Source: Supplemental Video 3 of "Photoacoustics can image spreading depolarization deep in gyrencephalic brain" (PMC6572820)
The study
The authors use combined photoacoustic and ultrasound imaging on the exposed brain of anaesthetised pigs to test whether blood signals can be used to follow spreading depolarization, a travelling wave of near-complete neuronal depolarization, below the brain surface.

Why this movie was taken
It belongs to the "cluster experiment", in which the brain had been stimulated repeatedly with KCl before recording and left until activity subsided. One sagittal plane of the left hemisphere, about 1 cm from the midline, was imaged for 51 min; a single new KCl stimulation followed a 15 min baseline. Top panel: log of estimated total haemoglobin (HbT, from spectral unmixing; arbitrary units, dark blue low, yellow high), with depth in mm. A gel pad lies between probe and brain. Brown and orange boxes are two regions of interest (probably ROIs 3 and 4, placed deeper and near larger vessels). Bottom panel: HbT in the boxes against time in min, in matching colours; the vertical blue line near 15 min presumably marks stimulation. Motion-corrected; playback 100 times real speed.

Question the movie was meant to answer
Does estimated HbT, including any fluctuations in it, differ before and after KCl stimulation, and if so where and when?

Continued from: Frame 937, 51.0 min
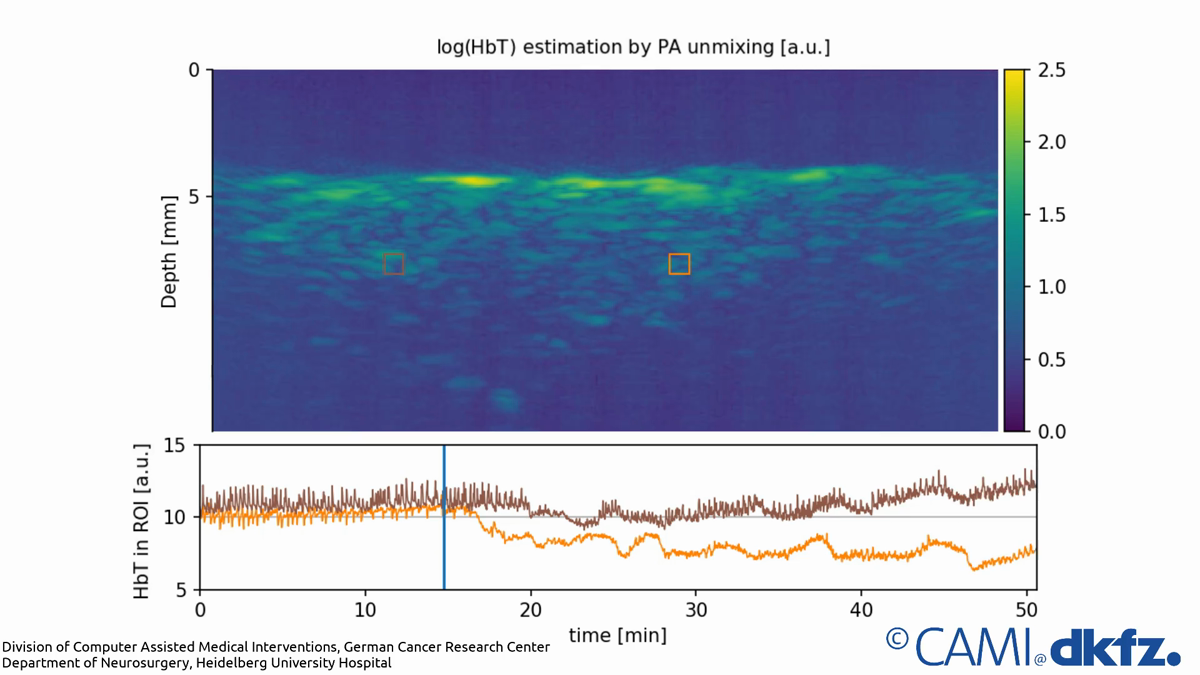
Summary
Pig cortex normally matches blood volume to demand by adjusting arteriolar tone, while Na/K-ATPase keeps extracellular potassium low. KCl can start a travelling depolarization that disturbs both. Here HbT reports only the blood.

For 15 min the two deep regions held nearly steady means, about 11 (brown) and 10 (orange), with rapid small swings and a slight upward drift. About 1.5 min after stimulation the orange region began losing blood volume, reaching about 8.3 by 18.5 min. The brown region, about 11 mm away, stepped down near 20 min and reached about 9.5 by 23 min. Slow recoveries and falls then continued. In the companion oxygenation recording of the same plane, seven waves of hypoxia pass the orange side (18.3 to 48.7 min) and reach the brown side 1.5 to 3 min later. Orange HbT rises after each wave but the first, then falls again; brown HbT usually peaks as the wave passes. The orange region ended near 7.7, below baseline, and the brown near 12.3, above it. A cluster of depolarizations with local loss of vascular control is the likeliest cause, though voltage was not recorded.

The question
The movie largely answers the question. HbT clearly differs after stimulation in both regions: a steady mean with rapid swings (12.9 min frame) gives way to slow cycles lasting several minutes. The change starts near 16.5 min in the orange region and 20 min in the brown (25.7 min frame), and continues to the end (38.6 and 51.0 min frames). It is a patchwork: the typical patch of tissue changes by 2% or less, but by 25 min about a fifth of box-sized patches have gained or lost more than 15%, and the orange box is among the largest losers. No front is obvious by eye, yet the map's pattern of change passes from the orange to the brown side, about 2.4 min later on average. Rapid swings shrink temporarily in the brown region; in the orange region they had already shrunk before KCl. One recording without an unstimulated control, voltage or blood pressure cannot prove KCl caused every later cycle.

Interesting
1. A surface segment about 2 to 4 mm from the orange region's position gains about 25% HbT by 25.7 min and about 50% by the end. The pial vessel may have dilated, or shifted slightly. Shading by extra surface blood is a poor explanation for the orange fall, because tissue around the box dims only about 2%. Confidence is moderate. Measure vessel diameter in three dimensions, with deep laser-Doppler flow as a check.

2. The brown region's rapid swings shrink to about a third during its first HbT fall, then stay near 80% of baseline even when HbT is high. They may reflect arteriolar tone at the first wave, or altered brain pulsation. Record breathing, pulse and arterial pressure with faster imaging.

3. The regions respond to the same waves in different phase and end in opposite states. The orange region refills behind each later wave, while the brown region tends to empty behind it. In rat cortex blood volume dips, overshoots and then stays low after one depolarization [PMC9714680]; local differences in these phases, or a mix of arterioles and venules in each box, could explain the contrast. The timing in the orange region is fairly clear, the brown pattern less so, and the causes are guesses. Combine electrode arrays with potassium, oxygen and single-vessel imaging.

